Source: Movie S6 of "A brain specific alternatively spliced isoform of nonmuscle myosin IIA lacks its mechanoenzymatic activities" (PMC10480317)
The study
The authors describe a brain isoform of nonmuscle myosin IIA, called NM IIA2, whose heavy chain has 21 extra amino acids in loop 2, near the actin-binding region of the motor domain. They compare it with the non-inserted form, NM IIA0, using purified human proteins made in Sf9 insect cells.

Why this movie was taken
It is an in vitro motility assay; there are no cells. Full-length NM IIA0 and NM IIA2, mixed 1:1, are tethered to a nitrocellulose-coated coverslip and treated with myosin light chain kinase to phosphorylate their regulatory light chains. Actin filaments labelled with rhodamine-phalloidin (red) are added in buffer with 1 mM ATP and methylcellulose at 30 °C, and imaged by TIRF microscopy. The myosin is not visible. Single panel; the printed clock runs from 00:00 to 00:50, read as minutes:seconds. Scale bar 10 µm.

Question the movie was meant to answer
How do actin filaments behave over time on a surface carrying equal parts of the two isoforms?

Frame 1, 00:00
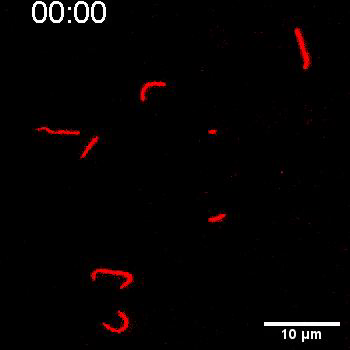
The system is a stripped-down actomyosin motor: nonmuscle myosin IIA molecules fixed to the coverslip and free actin filaments above them, with ATP as fuel. Phosphorylation of the regulatory light chains normally releases myosin II from its inhibited state, so its heads can bind actin, swing and let go when ATP binds. Since the motors are anchored, their strokes push the actin, and a working surface makes filaments glide pointed end first. Each nonmuscle IIA head spends only a small part of its cycle attached, so several motors must share a filament; methylcellulose helps by keeping actin near the surface between attachments.

Here, NM IIA0 and NM IIA2 can pull on the same filament. The 21-residue insert lies in loop 2, which contacts actin, so it could alter binding or cycling. The test is whether the mixture moves like one isoform, at an intermediate speed, or is held back by the slower partner.

At the start, about eight well-separated filaments, roughly 1 to 8 µm long, lie close to the surface in no common direction. Several are hooked within a micrometre or two, tight for stiff phalloidin-actin, so motors are probably holding or pushing them. One frame cannot show whether they are gliding.

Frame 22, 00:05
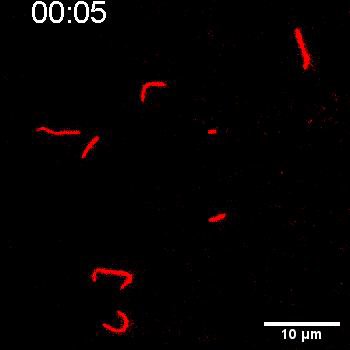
The actin is being held rather than transported: in these first five seconds no filament makes clear progress along its own axis. Bent and hooked filaments keep their shapes, and even the shortest, about 1 µm long, neither drifts away nor swivels. Untethered actin would jiggle visibly, so the surface probably grips most filaments at more than one point. Only small flexing shows, such as the lower end of the short oblique filament shifting by roughly 0.2 to 0.3 µm while its other end stays put, as expected for a loosely held tip.

Phosphorylated NM IIA0 alone typically glides actin at around 0.1 to 0.2 µm/s in similar assays, enough to see here. One possibility is that NM IIA2 heads act as tethers that resist NM IIA0's pull; inactive heads or poor phosphorylation could also stall filaments, and this movie alone cannot separate them. The initial hooks therefore look like held shapes, not signs of ongoing pushing.

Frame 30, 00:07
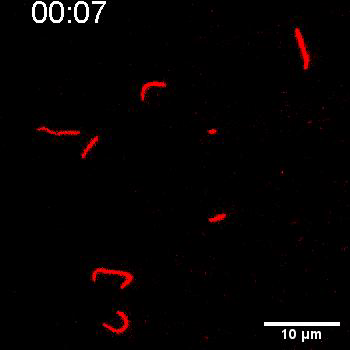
The filaments remain stalled, and the surface still holds them in place. Over these two seconds no filament advances along its axis or lets go, and the slight changes in outline are no larger than frame-to-frame flicker.

The strongly curved filaments are the best evidence for firm attachment. The C-shaped one has a radius of only about 1 to 1.5 µm, and phalloidin-actin bent that tightly stores tens of kT of elastic energy. If it were free it should spring open, although methylcellulose would slow this. Its unchanged curve therefore suggests several attachments along its length, probably myosin heads. Attachments that release could be replaced before the filament relaxes, so this does not show that the same heads stay bound.

After seven seconds, gliding at 0.1 to 0.2 µm/s would have carried actin 0.7 to 1.4 µm, about the length of the shortest filament, which has not left its spot. Slower creep is still possible.

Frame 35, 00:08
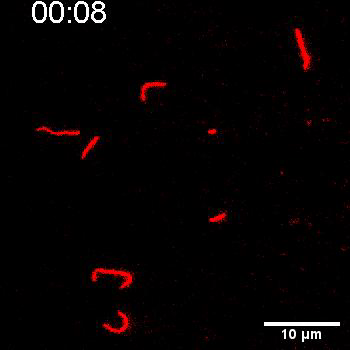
The actin stays held, with no visible gliding, release or uncoiling. Ends shift by at most about 0.1 to 0.2 µm, within the flicker between frames; one second of normal NM IIA0 gliding would be no larger, so the lack of net travel over the full eight seconds is the stronger evidence.

Holding actin in 1 mM ATP needs an explanation, because ATP normally frees a nucleotide-free myosin head within milliseconds. The surface could keep its grip through heads that linger in an ADP-bound, strongly attached state, through many weak attachments that replace one another, or through damaged heads that no longer respond to ATP. The loop 2 insert might favour either of the first two in NM IIA2, but that is a guess: the myosin is unseen, and filament position alone does not show which isoform is holding.

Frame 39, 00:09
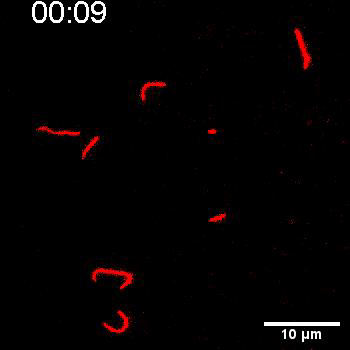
The actin remains held, with no filament gliding, detaching or changing its curve in this second; the small differences at filament tips are within flicker.

The lack of buckling says something about the forces. If active NM IIA0 heads were pushing a filament against a holding point ahead, the stretch between them should bow sideways. For phalloidin-actin, a free span of about 1 µm buckles under a little less than 1 pN, within reach of one or a few myosin heads. No new bend forms and no existing hook tightens over these nine seconds. So either the holding points are spaced much more closely than a micrometre, which would stiffen the actin against buckling, or little net push is being produced. Pulling against a holding point behind would leave a filament straight, so motor activity is not ruled out. Both isoforms could still be cycling without moving the actin.

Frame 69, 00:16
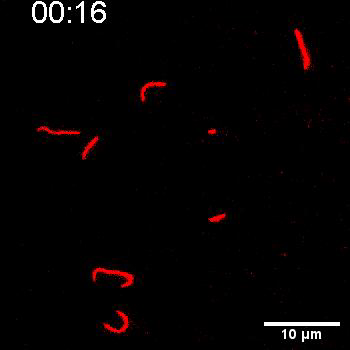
The surface still holds the actin without gliding it at a normal speed, but two bent filaments begin to creep along their own length. The C-shaped filament's lower end has drawn in by about 0.2 µm since the start, along the line of its arm. Around 00:14 to 00:16 the bracket-shaped filament's hooked tip also pulls in by roughly 0.2 µm. The shortest filament and the long straight one stay within 0.1 µm of where they began. Average travel is therefore at most about 0.015 µm/s, roughly a tenth of typical NM IIA0 speed.

This argues against simple averaging of the two isoforms. If NM IIA2 were immobile and the mixture ran at half speed, filaments should have travelled about 0.8 to 1.6 µm by now. Strongly holding heads could instead dominate, because each must let go before the filament can advance; in other mixed myosin surfaces the slower motor sets the pace [PMC5829915]. That fits NM IIA2 acting as a brake, if the NM IIA0 here is active. The creep could be motors inching the actin forward, or bent filaments slipping through attachments as they relax.

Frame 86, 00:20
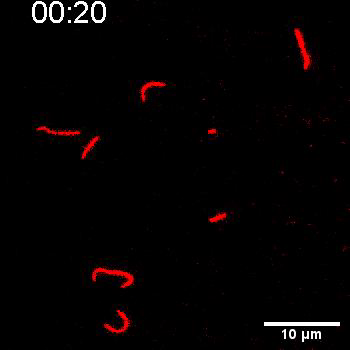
The actin stays nearly stalled, and the grip does not depend simply on filament length. Over these four seconds, filaments from about 1 µm to several micrometres long neither pivot nor let go, and their ends shift only within flicker. The largest travel since the start is still only about 0.2 to 0.3 µm, at the C-shaped filament's lower end and the bracket-shaped filament's hook, so even these have averaged only 0.01 to 0.015 µm/s.

Length matters because a short filament spans fewer myosins. If holding heads were sparse, some short filaments should meet none and glide on NM IIA0 alone, or swivel about a single attachment. The shortest does neither, so it probably has at least two attachments within a micrometre. In a 1:1 mixture, NM IIA2 could be dense enough to supply them, but so could inactive heads of either isoform. With only two filaments shorter than about 2.5 µm, this is weak evidence about spacing, and it still does not identify the holder.

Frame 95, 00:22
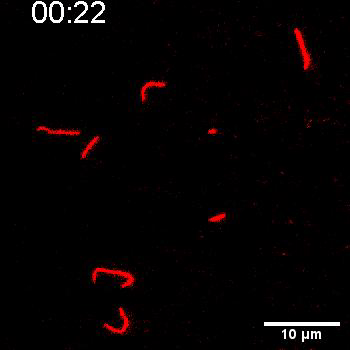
The C-shaped filament's grip probably loosened at one point: its upper arm swings outward and straightens between 00:21 and 00:22, moving the tip roughly 0.4 µm. That is larger than the earlier tip flicker. During the swing its lower end barely moves, although it has crept about 0.2 to 0.3 µm inward along the filament over the preceding 20 seconds. The swing itself therefore looks like a bent filament partly unbending, while the filament as a whole slides slowly toward the arm that opened.

The likely cause is a head near that arm letting go, so stored bending energy straightens the freed stretch until it meets the next attachment. That requires no power stroke, although actin fed slowly into the curve could have strained the contact, and a thermal swing or brief motor pull could look similar. If the arm stays open, release is the better reading.

If so, at least some attachments are reversible in ATP over tens of seconds, while enough others hold to prevent normal gliding. The remaining filaments show no comparable jump and none detaches, so this local change does not show that the surface has become motile, or which isoform let go.

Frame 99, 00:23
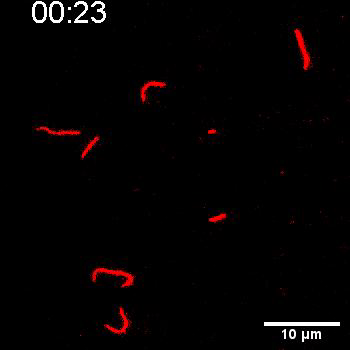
The surface still holds the actin, and the C-shaped filament keeps its newly opened arm: the tip stays within flicker of its 00:22 position, and the lower end has not moved. This slightly favours release of an attachment and partial unbending over a brief motor pull that then reverses, though one second is short.

The arm's steadiness is also informative. A freed phalloidin-actin stretch of 1.5 to 2 µm, fixed at its base, should wander by about 0.25 to 0.4 µm from heat alone, as much as the swing itself. A thermal swing therefore remains possible, but a loose arm would be expected to keep moving unless methylcellulose slows it. The arm has probably been caught again by other heads in its new position.

The other filaments show no gliding or detachment, and small differences along the bracket-shaped filament are within flicker. One local rearrangement has not led to transport.

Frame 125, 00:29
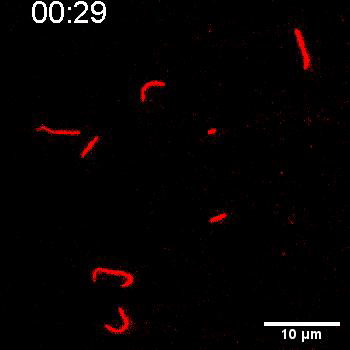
The surface still holds the actin, but one filament shows what a poorly anchored end does. The lower tip of the short oblique filament bends sideways by roughly 0.3 µm around 00:25 to 00:27 and is straight again by 00:29, while its upper end stays fixed. With no net travel, this is flexing rather than gliding. Heat could bend a free tip, with methylcellulose slowing its return, but a bend lasting a few seconds could also mean that a myosin head briefly caught or pulled it.

The C-shaped filament's arm has stayed open for about seven seconds, which strengthens the case for local release and recapture over a brief motor pull that then reverses. The same filament has also slid slowly: its lower end now lies about 0.3 to 0.4 µm inward of its starting place, an average of 0.01 µm/s. The second-shortest filament has edged about 0.1 µm along its axis, one end advancing as the other withdraws. The shortest tilts slightly near the end of the interval, too little to count as swivelling.

No filament glides at a normal speed or detaches. Individual contacts may be changing, but enough persist to slow transport at least tenfold.

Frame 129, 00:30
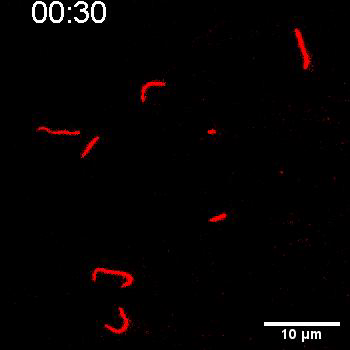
The surface still holds the actin, and this second adds only a reversal: the shortest filament, slightly tilted at 00:29, lies level again at 00:30 with its centre in the same place. A tilt that comes and goes is no larger than flicker for so short a filament, so it is not evidence of swivelling. If it was real, it would be a small wobble within a grip that restores the filament's direction, as two or more nearby attachments would. A filament on a single flexible myosin should instead drift progressively to new angles, though methylcellulose would slow that.

The C-shaped filament's arm remains open, and no filament detaches or moves measurably in this second. The local release seen at 00:22 has not led to normal gliding, so whatever holds the actin is probably replaced or shared quickly enough to keep the mixed surface nearly stalled.

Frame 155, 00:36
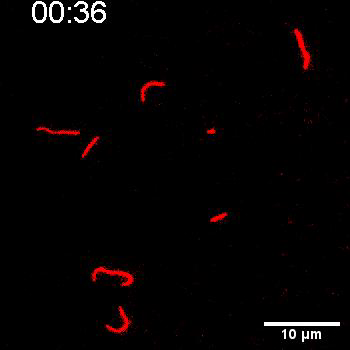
The mixed surface holds the actin but lets it creep, and the bracket-shaped filament now bends where that creep is blocked. Its hooked tip has drawn in by about 0.3 µm in total and stays there. From about 00:32 the bar bows outward by roughly 0.2 µm near its far corner, and the bow persists, while the arm beyond that corner does not withdraw. Actin sliding slowly toward a held stretch would buckle in this way, and the force needed over a micrometre or two is within reach of a few heads. Relaxation of bends already stored in the hook could feed the same slack, so motor drive is likely but unproven.

The second-shortest filament has also edged about 0.2 to 0.25 µm along its axis, one end advancing as the other withdraws. The shortest has begun to shift about 0.1 µm in nearly the opposite direction, so drift of the whole field cannot explain both.

The C-shaped filament's arm has stayed open for about 14 seconds. All eight filaments remain after 36 seconds, so full detachment is probably rarer than about 0.01 per filament per second, although methylcellulose would also slow escape. In this time, typical NM IIA0 gliding would have covered about 3.6 to 7 µm.

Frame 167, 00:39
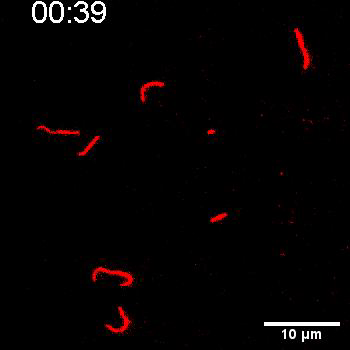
The surface still blocks transport, but the loosely anchored tip of the short oblique filament swings again. Between 00:37 and 00:38 its lower end moves sideways by about 0.5 µm, away from its previous line, and is still there at 00:39, while the upper end stays put. The last micrometre or so now turns by roughly 35 to 40°.

This is the tip that flexed at 00:25 to 00:27, so the final attachment probably still leaves it an overhang. Bending phalloidin-actin that much over about 1 µm costs only about 3 to 4 kT, within reach of heat, but a free tip should straighten well within a second unless methylcellulose slows it strongly. A head, of either isoform, has therefore probably caught the tip in its bent position. A power stroke is a poorer explanation, since myosin pulls mainly along the filament axis in steps of several nanometres.

The other filaments show no net travel or detachment, so the ends explore while the middles stay held.

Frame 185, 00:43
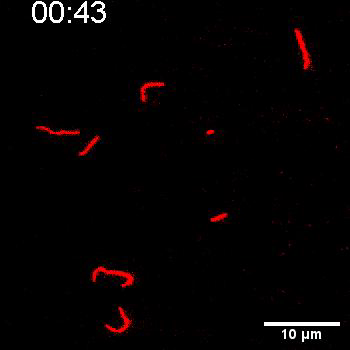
The surface still blocks normal gliding, and the short oblique filament's bent tip stays displaced. Its outline straightens a little at 00:40, but the lower end remains about 0.4 to 0.5 µm from its old line at every second through 00:43, while the upper end stays put. A free tip should wander back across its resting line. Staying on one side for about five seconds therefore favours a head having caught it in the new position, although strong slowing by methylcellulose is not excluded. The tip moves sideways without carrying the filament forward, so it gives no sign of a productive power stroke.

The long wavy filament next to it changes too: its outer end lifts by about 0.2 to 0.3 µm around 00:41 and stays there, probably because a contact near that end let go or was replaced.

The clearest transport is in the shortest filament, which has now crept about 0.25 to 0.3 µm along its axis, its trailing end following its leading end at roughly 0.015 µm/s since about 00:30. That is still about a tenth of typical NM IIA0 speed. It may be motor pull against strong resistance or slippage between attachments.

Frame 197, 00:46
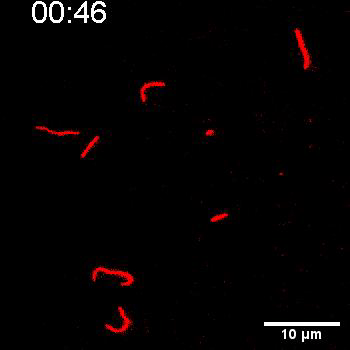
The surface still blocks normal gliding, while the short oblique filament's loose end finally recovers. Its lower tip stays turned aside through 00:45, then moves about 0.3 µm sideways to leave the filament nearly straight at 00:46, with the upper end in place. The movement is across the filament rather than along it, so it looks like elastic straightening, not gliding.

This was one excursion lasting about eight seconds, much longer than the flex at 00:25 to 00:27 and toward the other side. A long stay at one offset followed by a return within a second is what capture and release by a head would give. Slow thermal bending remains possible, because a free 2 µm overhang would wander by nearly 0.4 µm from heat alone, but it would not be expected to stay on one side for so long unless methylcellulose slowed it strongly. The recovery suggests that the attachments nearer the upper end have persisted or been replaced in place.

The shortest filament keeps creeping along its axis, now about 0.35 to 0.4 µm from its start. The C-shaped filament's changes stay within flicker, and no filament detaches.

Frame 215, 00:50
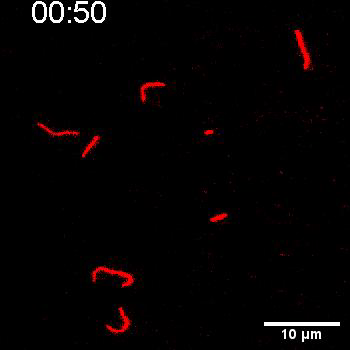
The mixed surface ends the recording still holding its actin, but another end probably loosens. Between 00:49 and 00:50, the outer end of the long wavy filament beside the short oblique one swings sideways by roughly 0.4 µm more, after its smaller lift at 00:41. Its middle has bowed the other way by about 0.1 µm since 00:46, and its opposite end has drawn in by a similar amount. The last 2 µm or so becomes nearly straight, as expected if a contact near the tip let go while actin was being fed slowly toward it. A thermal swing could look the same, and the recording stops too soon to see whether the new shape lasts. The bow in the bracket-shaped filament's bar also broadens after 00:48.

All eight filaments remain after 50 seconds. The shortest has crept about 0.45 µm, the C-shaped filament's lower end 0.4 to 0.5 µm and the second-shortest about 0.25 µm, or 0.005 to 0.01 µm/s on average. In the matching movies, NM IIA0 alone glides most filaments at about 0.1 to 0.2 µm/s, whereas NM IIA2 alone holds them with little measurable travel. The mixture therefore behaves almost like NM IIA2, not like an average, and its residual creep suggests that NM IIA0 still pulls.

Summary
Surface-fixed, phosphorylated NM IIA heads bind actin, and ATP should release them between strokes. Gliding requires heads to pull together and let go in time. Here the mixed surface holds all eight filaments for 50 s without normal gliding, but the hold is not absolute. The C-shaped filament's lower end draws in by 0.4 to 0.5 µm, mostly before 00:36. The second-shortest filament edges about 0.25 µm along its axis, and the shortest creeps about 0.45 µm, mostly after 00:30. The filaments move in different directions, with trailing ends following leading ends, so this is sliding rather than field drift.

Contacts also change locally. The C-shaped filament's arm opens between 00:21 and 00:22. The bracket-shaped filament's hook pulls in by 0.3 µm while its bar bows outward. The short oblique filament's tip is displaced from 00:38 to 00:45, and the wavy filament's outer end lifts at 00:41 and swings further at 00:50.

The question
On the 1:1 surface, actin stays attached and moves by only a few tenths of a micrometre, at about 0.005 to 0.02 µm/s where creep is clear. In the matching movies, NM IIA0 alone glides most filaments at about 0.1 to 0.2 µm/s and NM IIA2 alone shows little measurable travel. Equal averaging is therefore unlikely, and NM IIA2 acting as a dominant brake fits. Slower myosins also dominate other mixtures [PMC5829915], and a loop 2 insert in nonmuscle myosin IIB abolishes its motility [PMC3535348]. The movie answers how filaments behave clearly, though for few filaments and a short time. It answers why only partly: the myosin is unseen, and inactive heads or poor phosphorylation in this particular preparation are not excluded by movies of other surfaces.

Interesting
1. Several filaments creep along their axes, whereas clearly trackable ones on NM IIA2 alone stay within about 0.1 µm. NM IIA0 may still pull and advance actin each time holding heads let go. Confidence in the creep is high, in motor drive moderate. Test: vary the NM IIA0 to NM IIA2 ratio with fixed fiducial beads, with and without blebbistatin, marking filament polarity.

2. The bracket-shaped filament's hook draws in while its bar bows (00:14 to 00:50), as if actin slid slowly against a held stretch and buckled. The shape change is clear; a motor push rather than relaxation of stored bending is a moderate guess. Test: image the same shapes after ATP removal or blebbistatin, and see whether bows still grow.

3. The short oblique filament's tip stays displaced for about eight seconds, then returns within one. Capture and release by a head fits best, but thermal bending slowed by methylcellulose remains possible. Test: vary methylcellulose and myosin density, and compare dwell times with each isoform alone.

